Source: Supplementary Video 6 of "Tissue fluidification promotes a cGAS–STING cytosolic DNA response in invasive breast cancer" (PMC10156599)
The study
The authors use human breast epithelial cell lines engineered to express the endocytic protein RAB5A when doxycycline is added. Earlier work showed that RAB5A restarts collective movement in densely packed, immobile monolayers. Here they ask how this change in tissue state affects cells and their nuclei.

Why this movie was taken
It follows nuclear envelope integrity in living cells. MCF10.DCIS.com cells, a model of ductal carcinoma in situ, were seeded at jamming density and treated with doxycycline to induce the transgene before imaging. Left panel (CTR): control cells. Right panel (RAB5A): RAB5A-expressing cells. Green is EGFP-3NLS, EGFP carrying three nuclear localisation signals; it is normally held in the nucleus, and its appearance in the cytoplasm is used as a sign that the envelope has opened. Brightness differs between cells. Fluorescence time-lapse, one picture every 15 min over 30 h; no clock is printed. Scale bar 15 µm.

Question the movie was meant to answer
Where is the nuclear reporter over time in control and RAB5A-expressing monolayers, and does its location change in any cells?

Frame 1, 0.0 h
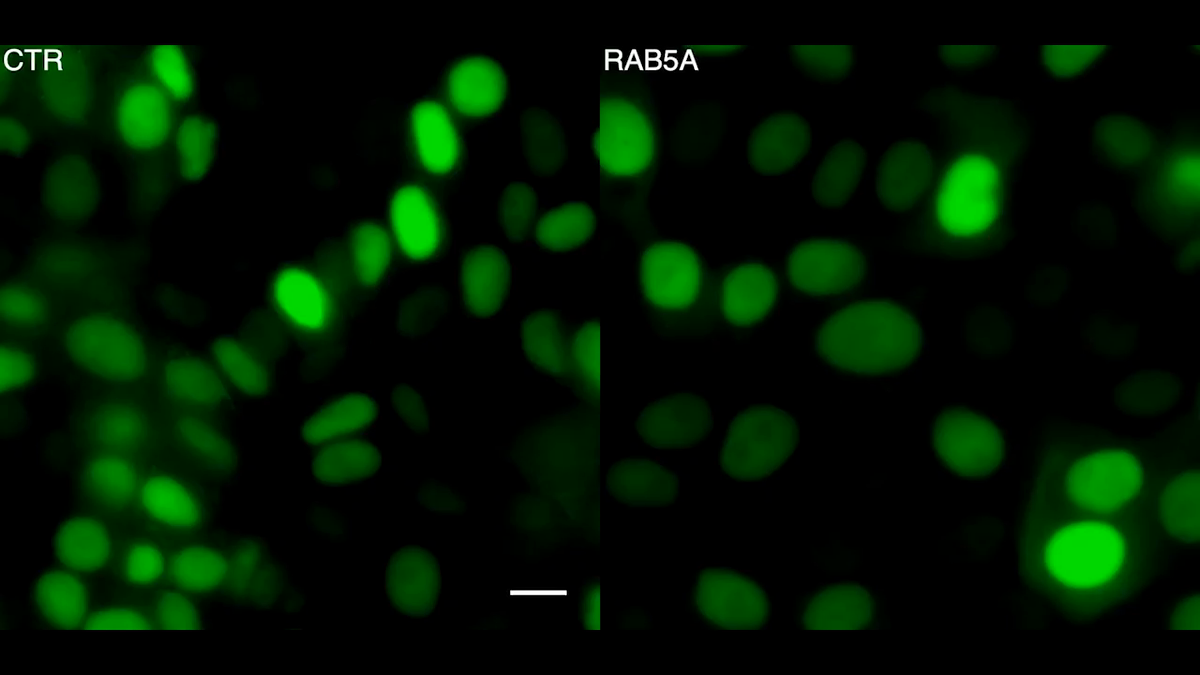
These are packed epithelial monolayers of DCIS cells, and the reporter reads out the barrier between nucleus and cytoplasm. EGFP-3NLS is small enough to seep slowly through nuclear pores, but importins keep carrying it back, so an intact envelope with active import concentrates it in the nucleus. A tear would spill it into the cytoplasm within minutes, and resealing would let import recover it. Mitosis also releases it, so cell rounding and division must be told apart from rupture. RAB5A drives early endosome traffic and, in earlier work, restarted collective motion in jammed monolayers; the test is whether that motion strains nuclei enough to open them.

At the start, nearly all labelled nuclei in both monolayers hold the reporter behind sharp borders, so their envelopes are closed. Many control nuclei are small, elongated and crowded, some blurred as if lying at another height, whereas RAB5A nuclei look larger, rounder and more widely spaced, perhaps because the cells are more spread. In the RAB5A monolayer, faint cytoplasmic signal surrounds a few of the brightest nuclei, including a close pair that may share one cell. Since those nuclei remain strongly filled, high expression exceeding import probably explains it, though an earlier, resealed rupture is possible.

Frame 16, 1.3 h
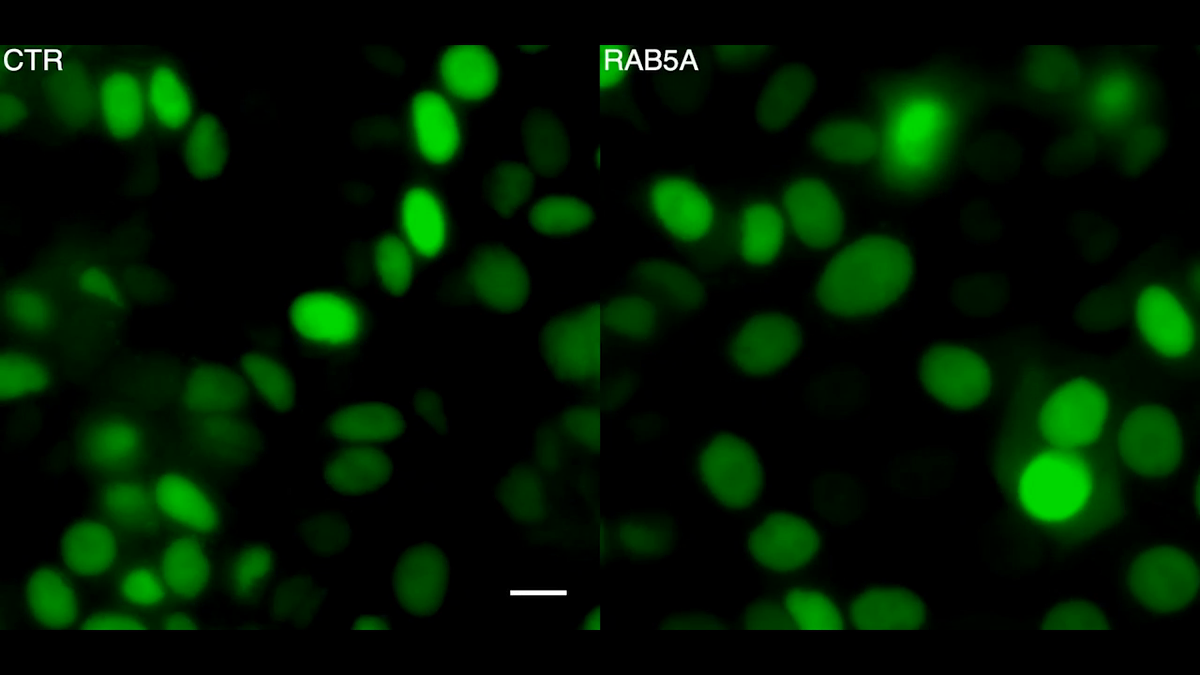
The RAB5A monolayer is flowing. Neighbouring nuclei travel the same way, but over different distances, roughly 15 to 35 µm in 1.3 h, which fits collective streaming of cells better than stage drift. Most control nuclei turn or shift only slightly, as expected of jammed cells. Nearly all moving RAB5A nuclei still keep the reporter behind sharp borders, so this motion is not opening their envelopes on a large scale. The close pair carries its cytoplasmic haze along unchanged, supporting a shared cell with surplus reporter over a fresh leak. The brightest nucleus further ahead changes outline and then blurs, probably by leaving focus; its core stays bright.

The clearest loss of containment is in the control, and it looks like mitosis. One large nucleus in the crowded region spills its reporter between 0 and 0.5 h, EGFP fills an even disc, and at 1.3 h the disc has parted into two dim, adjoining territories, as cytokinesis would do. Nuclei refilling in both would settle it. A smaller nucleus at the edge of this region keeps its reporter until 0.3 h and is gone by 0.5 h: mitosis, rupture or a height change. A wedge-shaped nucleus brightens at 0.8 h out of haze already present at 0.0 h, perhaps by reimport or compression.

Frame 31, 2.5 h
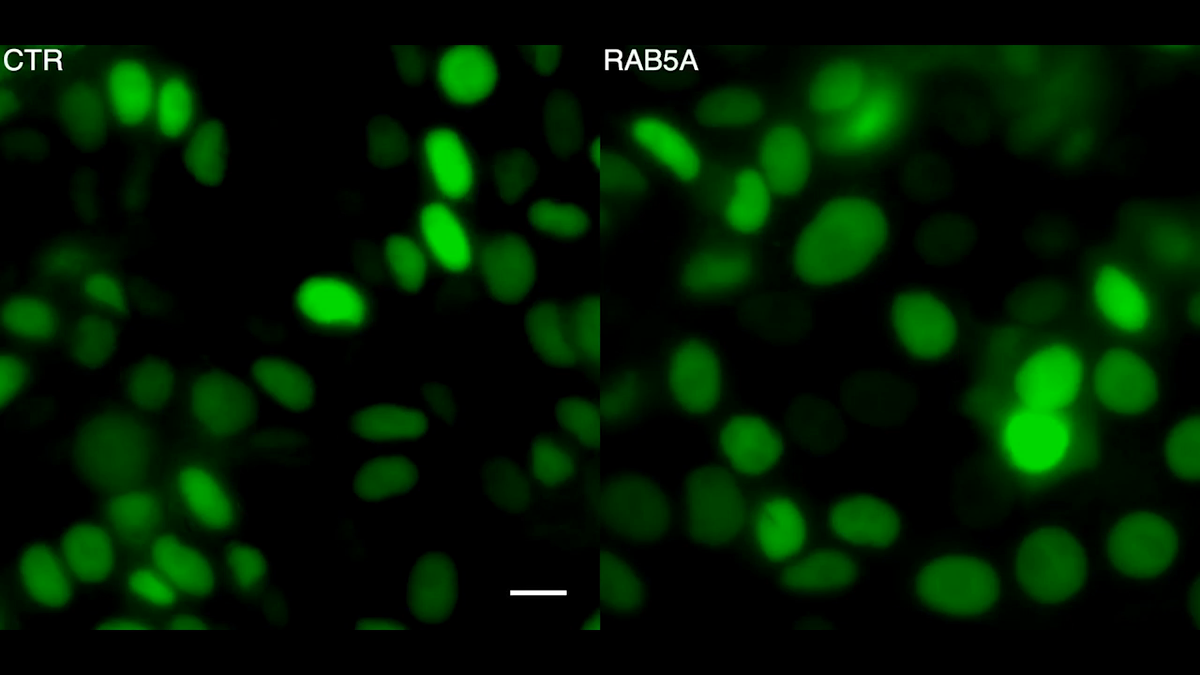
The control cell that lost containment earlier has divided. In each of its two territories a small nucleus refills between 1.5 and 2.0 h, one beside the wedge-shaped nucleus and the other about 18 µm away, each holding roughly a third of the parent's reporter by 2.5 h. Two closing daughter envelopes explain this better than a repaired rupture, which would refill one nucleus. A neighbouring control nucleus gives way between 1.8 and 2.1 h to a dim, even disc about 18 µm across that persists. That is what a rounded cell after mitotic envelope breakdown would look like, with rupture the alternative.

The RAB5A monolayer keeps streaming, and its nuclei visibly deform. One oval nucleus narrows to a rod, a neighbour bends, and another shows a dark crease, probably an envelope fold; all retain the reporter, so these strains stay below what tears an envelope. The close pair presses together while its hazy cytoplasm grows angular and extends a side lobe, probably as the cell is pulled or crawls. At the leading side, an already blurred nucleus disperses into broad haze between 2.4 and 2.5 h; rupture, mitosis and defocus all remain possible.

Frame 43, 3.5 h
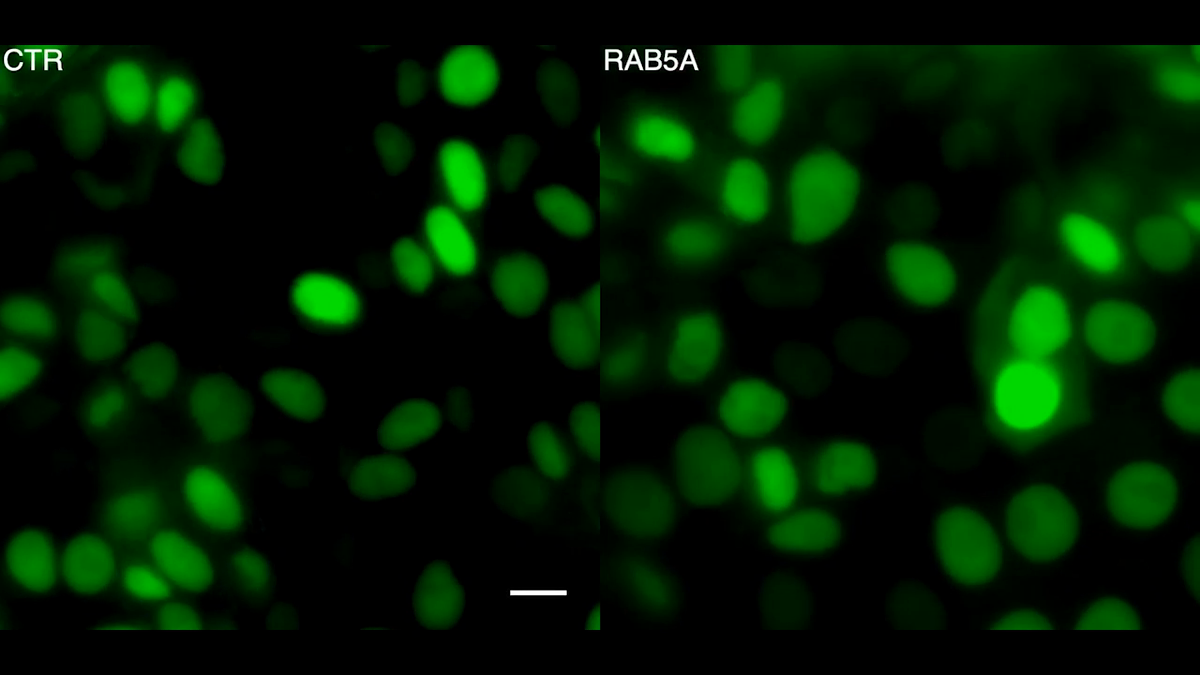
The dim control disc behaves like a cell finishing mitosis. After at least an hour as an even disc, it gives way between 3.2 and 3.4 h to a small compact nucleus beside residual haze, which brightens slightly by 3.5 h as a new envelope probably closes and imports EGFP. I cannot identify a second daughter, so late repair of a rupture is not excluded.

RAB5A cells keep streaming, mostly 10 to 15 µm in this hour, while control nuclei largely turn or jostle in place. The nucleus at the left narrows to a rod by 3.0 h, then widens again and shows a dark internal outline, probably a fold. Neighbours become notched, and the large oval one turns angular. None visibly leaks, so these nuclei bend and partly recover with closed envelopes.

The hazy cell withdraws its side lobe by 3.0 h and stretches its cytoplasm forward along the flow, as a crawling cell would. Its two nuclei slide slightly apart, both still strongly filled, which argues against fresh rupture.

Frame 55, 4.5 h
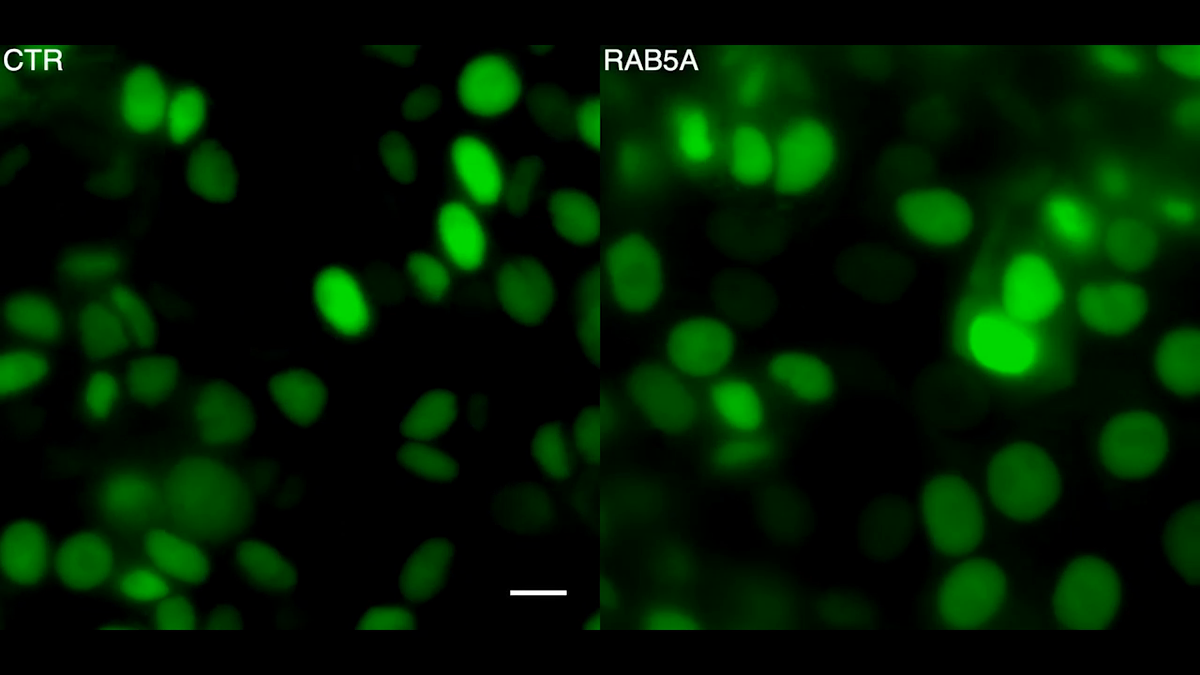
A third control cell in the crowded region has probably entered mitosis. Its oval nucleus, sharply bounded until 4.2 h, gives way by 4.4 h to a dim, even disc that reaches about 23 µm across at 4.5 h. EGFP filling a rounded cell after envelope breakdown would look like this, though rupture is not excluded until daughters appear. Haze left by the earlier dividing cell fades nearby, as expected if new nuclei import the reporter.

RAB5A cells travel at unequal speeds, from about 6 to 25 µm in this interval, so neighbours shear and press on one another. The large angular nucleus closes against the one beside it, and a notched nucleus becomes kidney-shaped. The brightest nucleus of the hazy pair stays round until about 4.2 h, then flattens obliquely against its partner, probably squeezed as their cell crawls. All stay filled, so I see no convincing rupture; a few neighbours blur, too ambiguously to call leaks.

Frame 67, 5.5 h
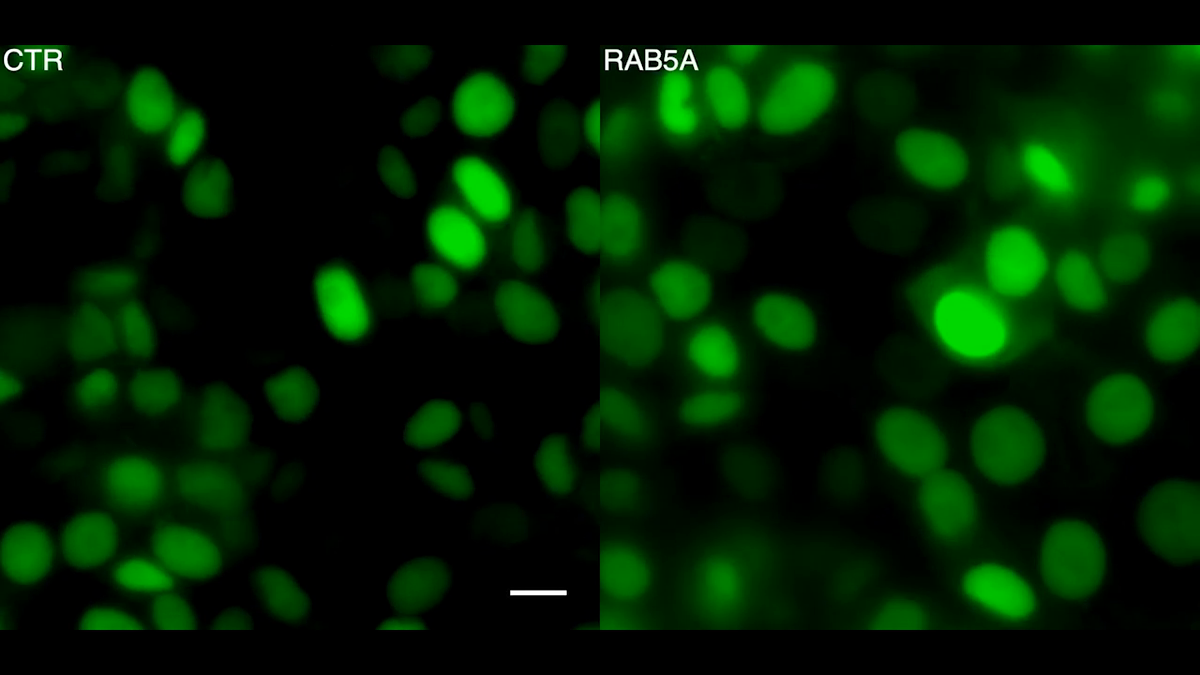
The third control cell now looks like one leaving mitosis. Its even disc lasts until at least 5.0 h, then by 5.4 h shrinks to a smaller, angular nucleus amid residual haze, as expected when a new envelope closes and reimports EGFP. The nucleus beside it sharpens and brightens, but it was there before the disc resolved, so it is not clearly a daughter and late repair of a rupture remains possible. A fourth control nucleus, farther out in the crowded region, gives way around 5.0 h to a broad, fading haze: mitosis, rupture or defocus.

RAB5A cells keep streaming, about 6 to 18 µm, with no convincing release from any nucleus in focus. The kidney-shaped nucleus folds into a deep crescent by 5.0 h, then opens into an oblong by 5.4 h, still filled; another becomes sharply lobed. Such reversible bending suggests pliable nuclei with closed envelopes. The hazy cell pulls in its rear strands and points its cytoplasm forward, while both nuclei stay bright.

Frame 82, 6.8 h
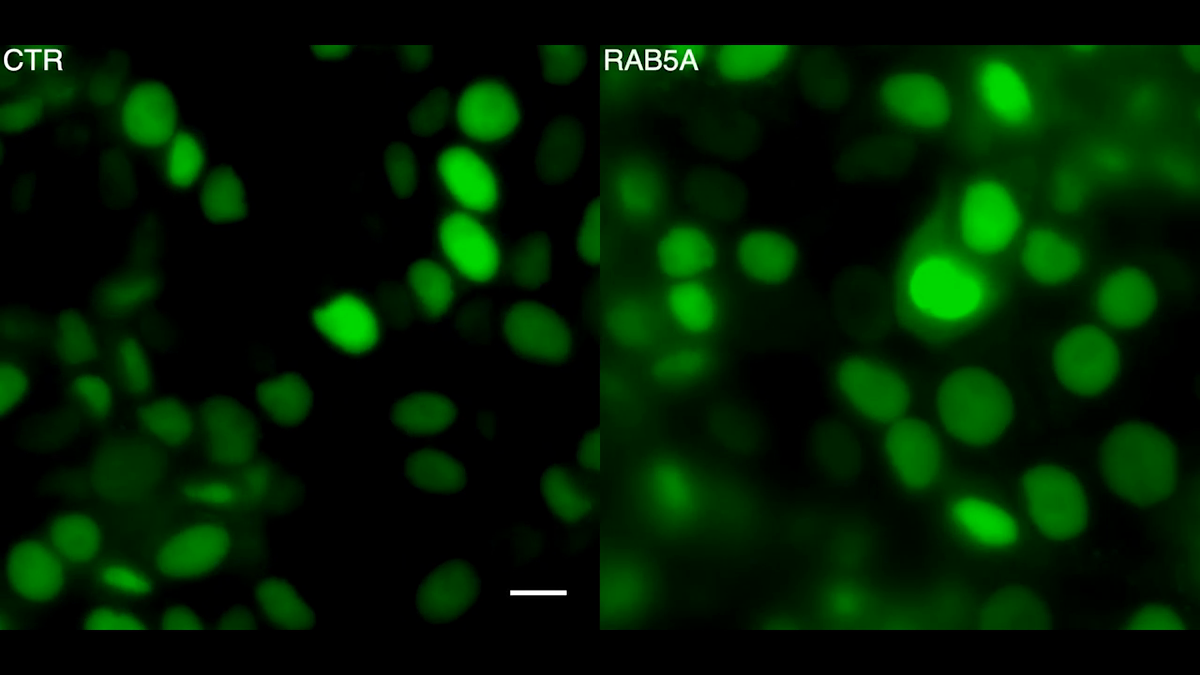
Another control cell has probably entered mitosis, releasing EGFP as its envelope breaks down. The bright nucleus in the crowded region is intact at 5.7 h, gives way by 6.0 h to a dim, even disc about 19 µm across, and is still open at 6.8 h. It is the nucleus I had noted as brightening beside the third dividing cell; reopening so soon argues against its being that cell's daughter. Rupture remains possible. The brightest isolated control nucleus shortens and gains a pointed corner, from pressure or rotation, without leaking.

RAB5A cells keep streaming, mostly 10 to 20 µm, with nuclei still filled. The hazy cell rounds its rear and extends a narrow lobe along the flow, while its nucleus turns and flattens on the side facing its partner. As the two separate, the haze follows mainly the brightest nucleus, so they may belong to neighbouring cells, contrary to my shared-cell reading. A bean-shaped neighbour becomes more compact. Several leading nuclei blur together, more likely from a height change than simultaneous rupture.

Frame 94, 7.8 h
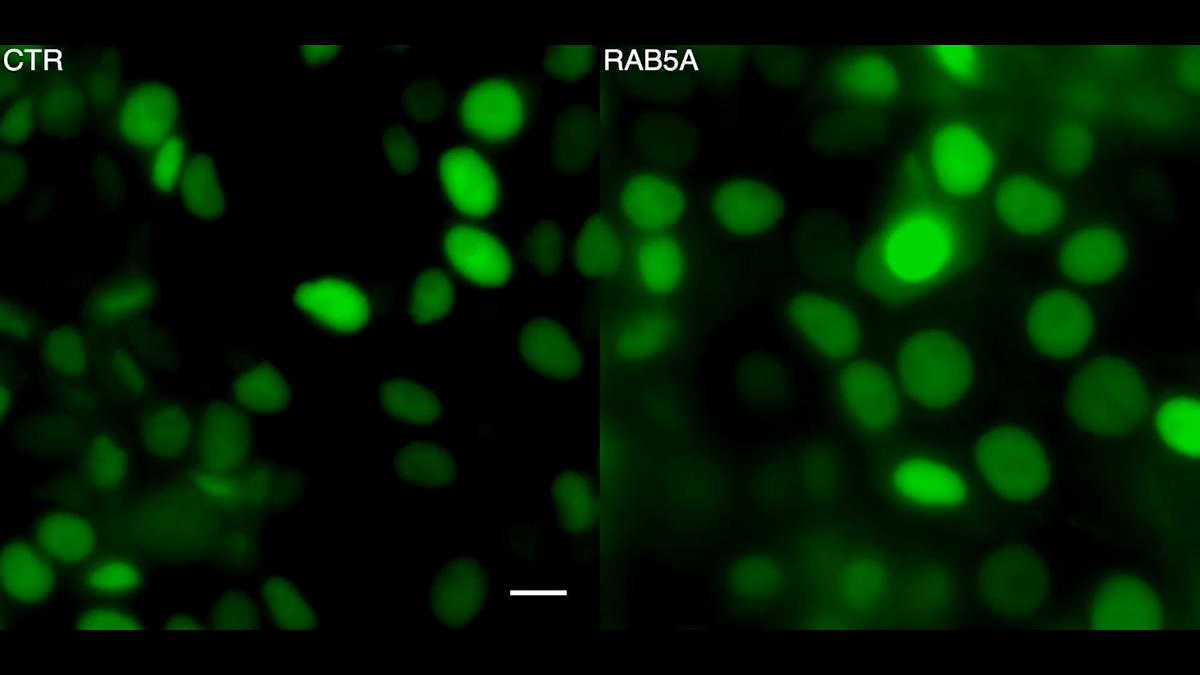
Another control cell has probably entered mitosis. The large oval nucleus in the crowded region holds the reporter until 7.3 h, then by 7.6 h gives way to a broad, dim haze that remains at 7.8 h. Envelope breakdown would release EGFP this way, although the irregular outline, rather than a neat disc, keeps rupture open. The adjacent dim disc shrinks by 7.3 h to a small nucleus, as if a new envelope is importing EGFP; I cannot identify a second daughter. The brightest isolated control nucleus lengthens into a blunt nose without leaking.

RAB5A cells keep streaming, mostly 13 to 20 µm, with reporter still confined. The brightest nucleus rounds out as its partner moves ahead, as expected if compression between them eases. Its hazy cytoplasm narrows forward into a strand and broadens behind; the partner carries little haze away, further favouring separate cells. A notched neighbour smooths into an oval by 7.6 h, another deformation reversed without detectable leakage.

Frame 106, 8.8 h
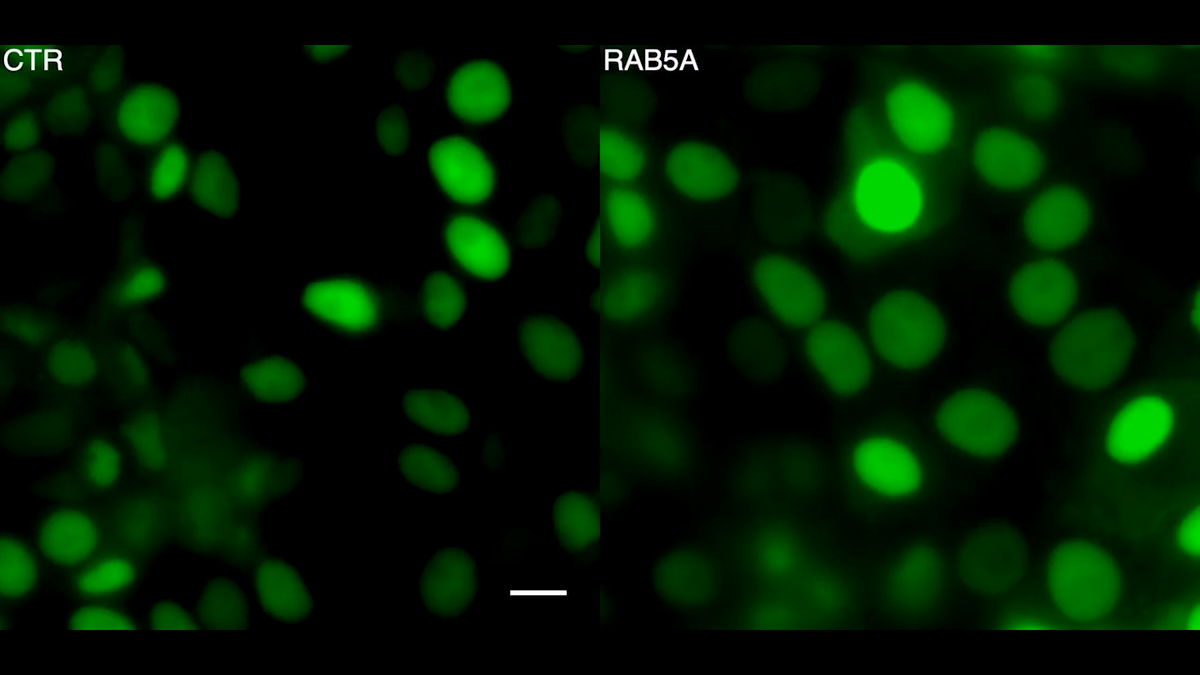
Another control cell in the crowded region opens its nucleus abruptly: an oval nucleus still holds EGFP at 8.7 h, then by 8.8 h only a broad, faint haze remains. Mitotic envelope breakdown is again my first guess, with rupture or a height change not excluded. Next to it, the cell that opened by 7.6 h now looks mitotic: its haze stays single through 8.3 h, then at 8.5 h parts into two adjoining rounded territories about 17 µm apart, as cytokinesis would do, each starting to brighten at its centre by 8.8 h. Elsewhere, a control nucleus beside the brightest isolated one becomes notched around 8.3 h and is smooth by 8.8 h without losing its reporter, so jammed cells bend nuclei reversibly too.

RAB5A cells keep streaming, about 9 to 16 µm, with neighbours now moving more alike. The large dim nucleus grows angular as a bright one turns and lengthens beside it, probably through mutual pressure, and both stay filled. The brightest nucleus lengthens briefly, then rounds, its cytoplasmic haze persisting without an obvious burst.

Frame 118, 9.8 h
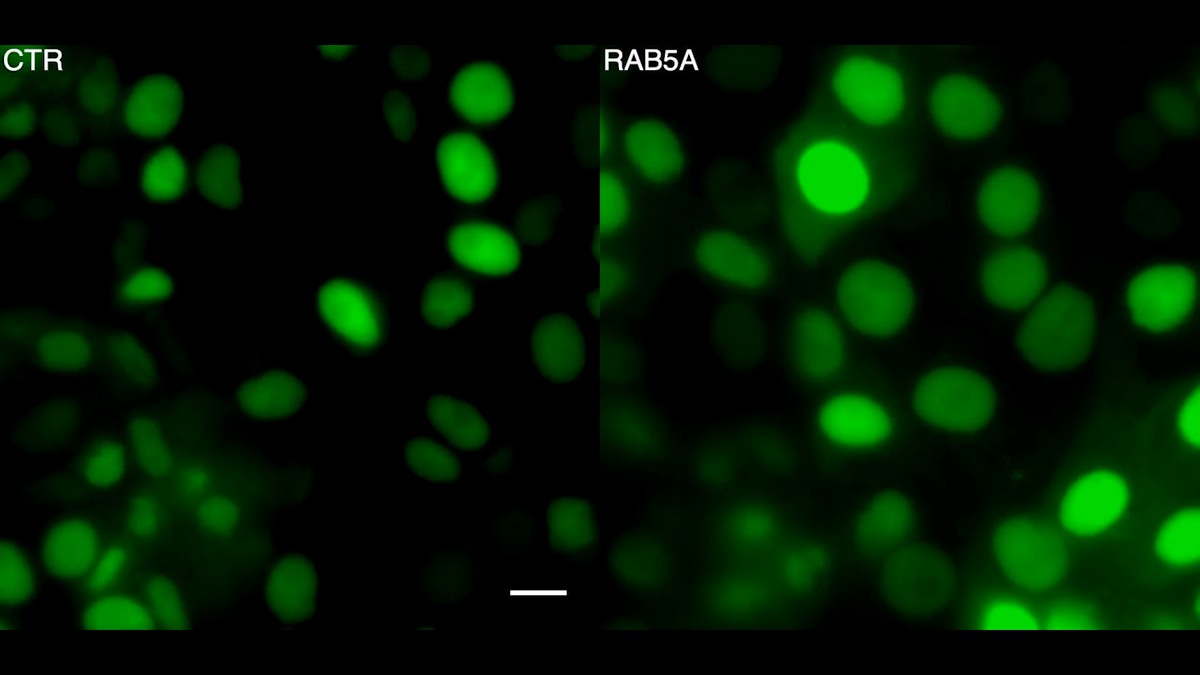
The control cell whose haze had parted now looks like one completing division. By 9.0 to 9.3 h a small nucleus stands in each of its two territories, sharper and about 19 µm apart by 9.8 h, as reassembled envelopes reimport EGFP; lying in separate halves of one cell, they are probably sisters. A fainter spot appears nearby at 9.8 h. The cell that opened at 8.8 h still spreads its haze alongside without nuclei of its own. In the sparser area, an oval nucleus holds EGFP until 9.7 h and is a dim, even disc about 15 µm across at 9.8 h: probably another mitotic entry, with rupture possible.

RAB5A cells keep streaming, but unevenly. Most nuclei move 9 to 16 µm, while one bright nucleus travels about 23 µm in a diverging direction. Faint cytoplasmic EGFP now lies mostly behind it, perhaps as its cell stretches or from a neighbour. The large dim nucleus becomes more pointed against its neighbour, and another narrows by 9.3 h, then partly widens; both stay filled. The hazy cell tapers at one end without a new leak.

